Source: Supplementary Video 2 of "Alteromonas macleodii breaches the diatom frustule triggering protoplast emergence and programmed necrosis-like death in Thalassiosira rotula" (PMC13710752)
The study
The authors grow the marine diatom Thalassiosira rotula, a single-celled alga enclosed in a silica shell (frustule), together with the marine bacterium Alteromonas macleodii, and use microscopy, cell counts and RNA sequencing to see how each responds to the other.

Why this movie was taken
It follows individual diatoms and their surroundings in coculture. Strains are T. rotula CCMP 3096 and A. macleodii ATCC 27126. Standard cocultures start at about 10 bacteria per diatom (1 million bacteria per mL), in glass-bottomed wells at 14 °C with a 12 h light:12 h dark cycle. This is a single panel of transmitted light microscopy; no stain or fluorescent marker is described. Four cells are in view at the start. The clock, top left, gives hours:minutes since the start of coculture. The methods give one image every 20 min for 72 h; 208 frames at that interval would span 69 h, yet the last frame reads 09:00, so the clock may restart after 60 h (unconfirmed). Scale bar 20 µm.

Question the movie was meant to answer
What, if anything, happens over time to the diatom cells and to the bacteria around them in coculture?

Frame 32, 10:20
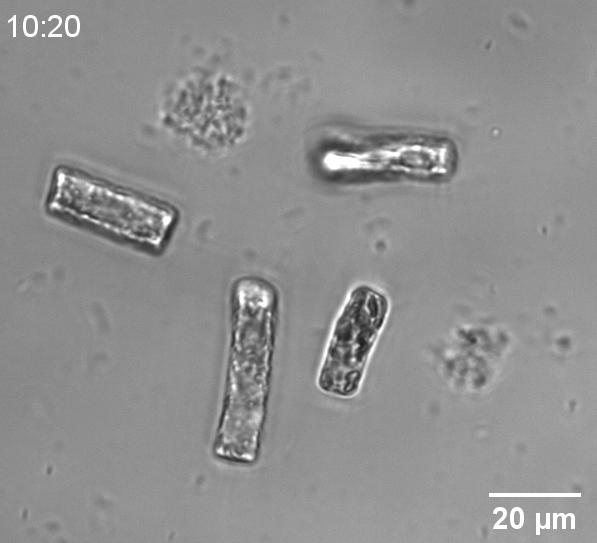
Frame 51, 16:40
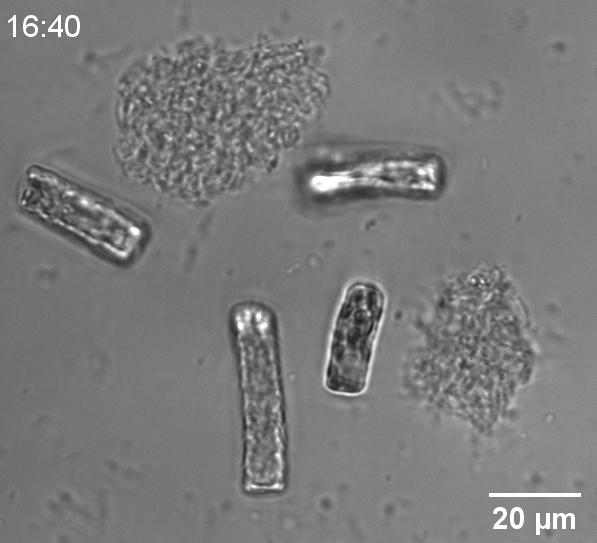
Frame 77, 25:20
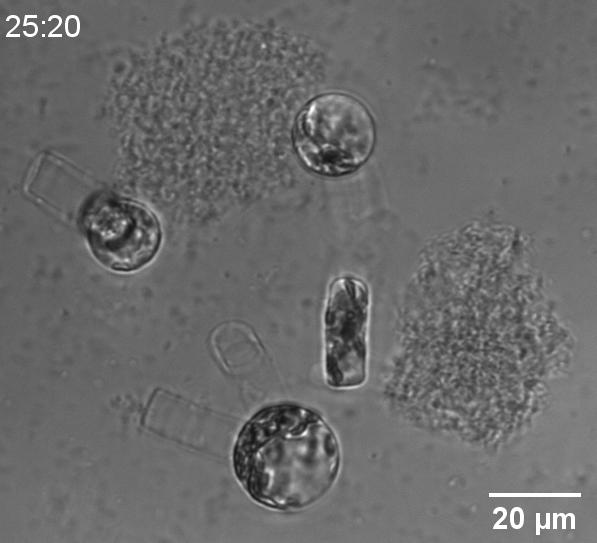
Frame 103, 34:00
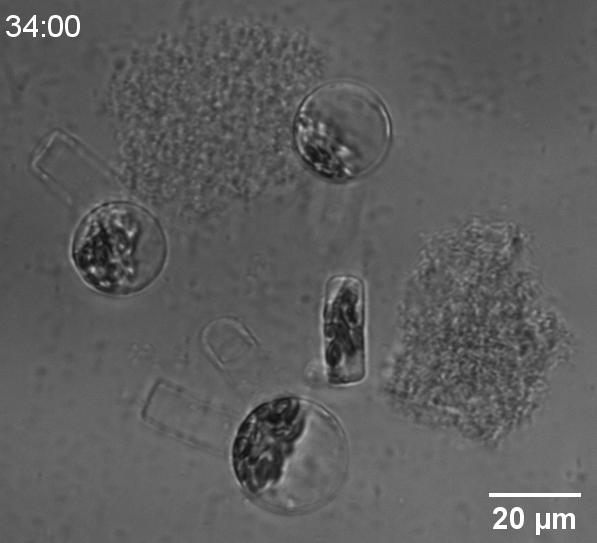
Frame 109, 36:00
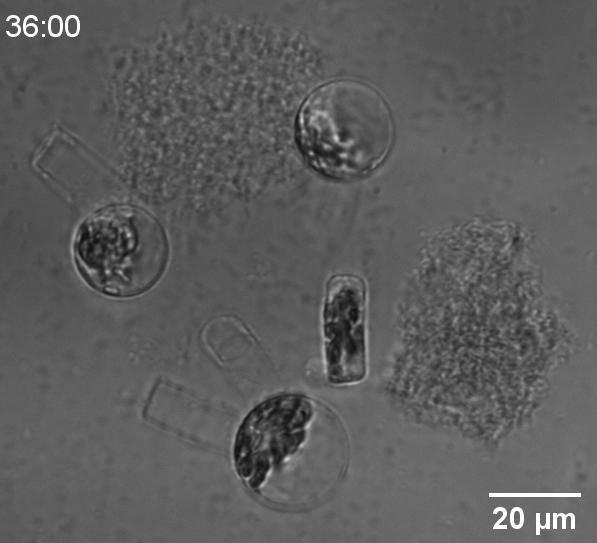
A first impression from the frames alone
Colony spread stops just as the diatoms begin to open. Seen: two separate colonies that had grown more than fourfold in about 6 h stop spreading near 20:00-21:00, and the first diatoms bend or open from about 20:20. Free specks level off by about 24:00. Two colonies of different size stopping together argues against a colony-size limit. Inference: a shared cue is possible, such as nutrient exhaustion, a density-dependent bacterial product, a dark-light transition, or something released by the opening diatoms. The order matters: bacterial stationary phase could trigger opening, or opening could inhibit bacteria.

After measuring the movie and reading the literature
Bacterial patches stop spreading around diatom opening, not together
In one field, both of two bacterial patches stop spreading, at about 18-19 and 20.5-21 hours, and both slow down before any diatom in view clearly breaks out of its shell, so the near-coincidence is probably ordinary end-of-growth, although the cause was not tested.

The cause of the stop could not be tested: that needs replicate fields, colony volume, altered inoculum or light, and a no-diatom control. What follows is two colonies in one field.

Both bacterial patches (2 of 2) spread on the glass beside four diatoms and then hold their outline for two days. Their areas level at about 1700-1900 square micrometres (upper left, masked lower bound) and 1500-1750 (lower right). Free specks level from about 22-24 h.

The first reader's claim that they stop together is not supported. Breakpoints are about 18.3 and 20.6 h, and the normalised curves overlay after a 2.2 h shift. Several measurements weaken that lag. The upper-left patch loses contrast from 18 h; blurring the other patch to match moved its break 0.7-0.8 h earlier. With a contrast-relative threshold only 2 of 3 upper-left sectors precede every lower-right sector. Interior texture freezes in the opposite order, although the upper-left patch is defocused. A lag of 1-2.5 h is the best estimate, so simultaneity cannot be used to rule out a size or local-density limit; nor is such a limit shown.

Order matters for cause. Front speed falls from about 2 micrometres per hour after 15 h in one patch and 17 h in the other. The 3 of 4 cells that open first show a clear bend or bubble at 20:20 or later. Visible opening in this field therefore did not start the slowdown. Diatoms outside the field are not excluded: the paper has more than half open by 20 h, and Video 1 shows bending at about 17 h. In the other direction, opening needs contact, and antibiotic at or after 9 h no longer reduces the 72 h outcome, when these patches were still small and growing; that test does not score opening time. In Video 1, 4 of 4 cells open with no colony in view, and the cell beside the lower-right patch never opens. No brightness step falls at 20-21 h, but the light schedule on this clock is unknown.

The simplest account, inferred, is ordinary end of growth in surface patches on limited carried-over carbon, perhaps with thickening, in parallel with a diatom programme set earlier.

The paper already joins bacterial growth and opening in one phase, 11-35 h, and cites this movie for biofilm only. Supplementary Fig. 4 was viewed; the main figures were unavailable. Density-linked algicidal action is known in Kordia. What is left as new is small: arrest timing of two patches.

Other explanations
1) One well-wide cue (including shared nutrient exhaustion acting everywhere at once), about 20%. For: both stops and the speck plateau fall within about 5 h. Against: stagger of the two colonies, itself weakened by sector overlap; different local delay not excluded.
2) Opening diatoms inhibit the bacteria, about 7%. Against: slowing precedes opening of all 3 opening cells in view. Not excluded: diatoms outside the field, since the paper has >50% open by 20 h and Video 1 bends from 17:00, or leakage before visible opening.
3) Bacterial stationary phase triggers opening, about 5%. Against: fate set by 9 h, while these colonies still grow; 1 of 4 cells, beside C2, never opens; 4 of 4 cells in Video 1 open with no colony in view. Caveat: the antibiotic test scores outcome at 72 h, not timing.
4) Light transition, about 3%. No brightness step at 20-21 h, but the light schedule on this clock is unknown, so not truly tested.
5) Artefact of focus or masking, about 5% for the plateau; it does bias C1 by up to about 0.8 h. C2 keeps its contrast and still plateaus.
6) Flat-to-thick switch with continuing growth: a variant of the best explanation; C1 contrast loss and late freeze fit, C2 early freeze does not.

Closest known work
Nearest opened: PMC13710752 (source): same pair, bulk bacterial growth and opening in one phase; left over here is only the colony-by-colony arrest timing.
PMC13059764 (opened passages): A. macleodii EP with T. pseudonana, algicidal exudate and then aggregation round debris by day 8; here patches grow before opening and away from debris.
PMC10653928 (opened passages): Alteromonas sp. L15, organic supply activates killing; no surface-colony arrest in the passages read.
PMC3117869 (opened passages): Kordia algicida, density-dependent protease release starting in late exponential phase; diffusible, unlike the contact-dependent effect here.
Not opened, listings only: PMC9873259; PMC4208374, PMC11285826, PMC3498271 on flat-to-3D microcolony growth.

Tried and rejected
A 2x-background threshold leaked into the specks. Radial rays failed where they met diatoms or the ray limit; replaced by masked areas and sectors. Whole-colony cross-correlation before 20 h gave spurious shifts; replaced by small-window matching. A field-wide freeze was suggested by background correlation rising at 20 h, but speck persistence above chance rose only slowly (0.17 at 20 h, 0.30 at 24 h, 0.46 at 30 h) and stayed about 0.1-0.2 in Video 1, so it is not claimed. t95 values for the relative threshold were invalid (0.00) and not used. The claim that both colonies end at the same size was narrowed: C1 area is a masked lower bound.

